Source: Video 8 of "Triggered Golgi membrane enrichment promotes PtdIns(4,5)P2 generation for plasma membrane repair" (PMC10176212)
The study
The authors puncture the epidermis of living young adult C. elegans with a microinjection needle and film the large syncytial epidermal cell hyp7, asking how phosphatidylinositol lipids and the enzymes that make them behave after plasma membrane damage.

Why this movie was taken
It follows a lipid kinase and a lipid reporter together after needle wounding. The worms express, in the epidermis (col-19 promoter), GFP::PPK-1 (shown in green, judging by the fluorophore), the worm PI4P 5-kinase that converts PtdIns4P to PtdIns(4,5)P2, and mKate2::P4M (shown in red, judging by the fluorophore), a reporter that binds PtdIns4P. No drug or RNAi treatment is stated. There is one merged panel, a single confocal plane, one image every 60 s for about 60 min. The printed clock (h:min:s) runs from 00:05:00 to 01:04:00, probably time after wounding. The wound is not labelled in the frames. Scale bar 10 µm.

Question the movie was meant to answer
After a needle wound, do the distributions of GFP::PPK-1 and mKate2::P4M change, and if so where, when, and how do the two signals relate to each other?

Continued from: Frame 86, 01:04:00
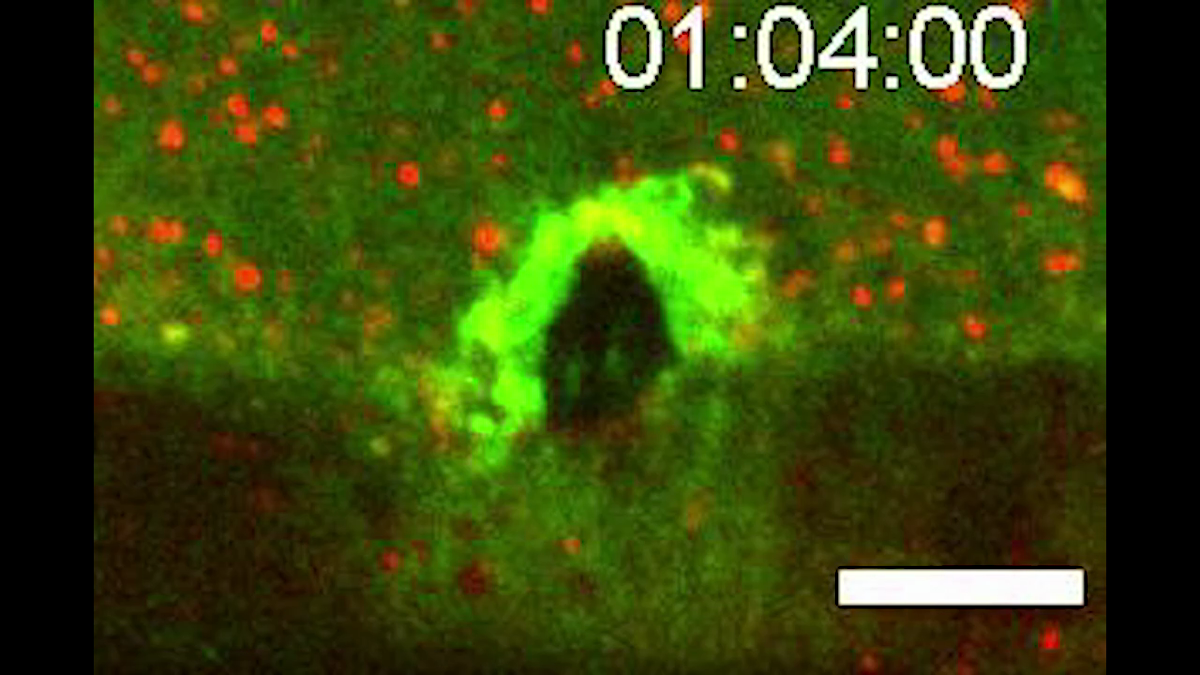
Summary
Hyp7 is a syncytium, so a puncture must be repaired within one continuous membrane. PPK-1 makes PtdIns(4,5)P2 from PtdIns4P, and in other cells that lipid helps organise actin and membrane traffic. At 5 min, PPK-1 was grainy, partly coincident with P4M, and widespread around a depleted gap about 8 µm wide, the probable wound. From about 9 min, PPK-1 concentrated along one flank, and by 21 min along both. It then condensed into clusters and lobes (25-29 min), bridged the flanks from about 32 min, and formed a thick arch by 47-53 min that was still being remodelled at 64 min. Distant PPK-1 became smoother and lost its overlap with P4M puncta. P4M gathered at the wound too, as a weaker, diffuse signal: on both flanks by 21 min, along a faint arch by 45 min, and most strongly at the apex by 61-64 min. The gap narrowed slowly to about 5.3 µm and stayed open in this plane. Sustained local recruitment or retention of PPK-1 on remodelling membrane that also carries PtdIns4P is the likeliest account; the lipid product, actin and resealing were not observed.

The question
Largely answered for this wound. PPK-1 redistributes strongly: it is diffuse at 5 min, enriched on two flanks at 21 min, a near-continuous horseshoe at 37 min, and a dense arch at 53 and 64 min. P4M redistributes in the same places but more weakly. At 21 min it is up to about twice the nearby cytoplasm on both flanks and reaches nearly a micrometre closer to the gap than PPK-1; PPK-1 then spreads inward over that rim. The apex gains P4M from about 32-37 min, as PPK-1 bridges it. The signals therefore overlap along the arch, while the bright P4M puncta stay outside. One flank briefly loses about a quarter of its P4M (29-41 min) while PPK-1 stays intense, which could be local consumption. The side facing the dim strip gains no PPK-1 band, only a thin late P4M rim and a broad zone of both reporters. Some signal leakage is possible, but it cannot alone produce the flank dip and the apex maximum. In other wounds from the same study P4M and PH::GFP, a PtdIns(4,5)P2 reporter, form overlapping rings, so a P4M ring is not unique to this worm. Without a pre-wound frame, an unwounded control with this reporter pair or other planes, early changes and PtdIns4P turnover cannot be judged.

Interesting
First, PPK-1 outlines dark holes and, near 61 min, a hollow loop that soon collapses. These could be vacuoles or membrane folds formed during repair; similar loops carry a myristoylated membrane marker in another wound of the study. I am moderately confident of the shapes, but not of their origin. Fast z-stacks with a plasma membrane marker and an extracellular dye, followed by electron microscopy, would separate them.

Second, the dim strip responds differently. It makes no sharp PPK-1 band, yet a zone more than 15 µm long beside the gap keeps about twice the PPK-1 of the rest of the strip and gains P4M. If this is hyp7 over muscle, which is extremely thin and held by hemidesmosomes (PMC10010689), cytoplasm and organelles may be entering it, or it may be swelling into the plane. Wounds at mapped positions, imaged in 3D with attachment markers, would test this.

Third, P4M accumulates most at the apex, where the PPK-1 arch forms last, so substrate lipid and kinase may arrive on the same membrane, perhaps from the Golgi: in another wound of the study a TGN-38 reporter also gathers around the gap. Confidence is moderate that P4M accumulates and low for its source. Single-label controls, a P4M mutant unable to bind lipid, and PI4-kinase depletion would test it.

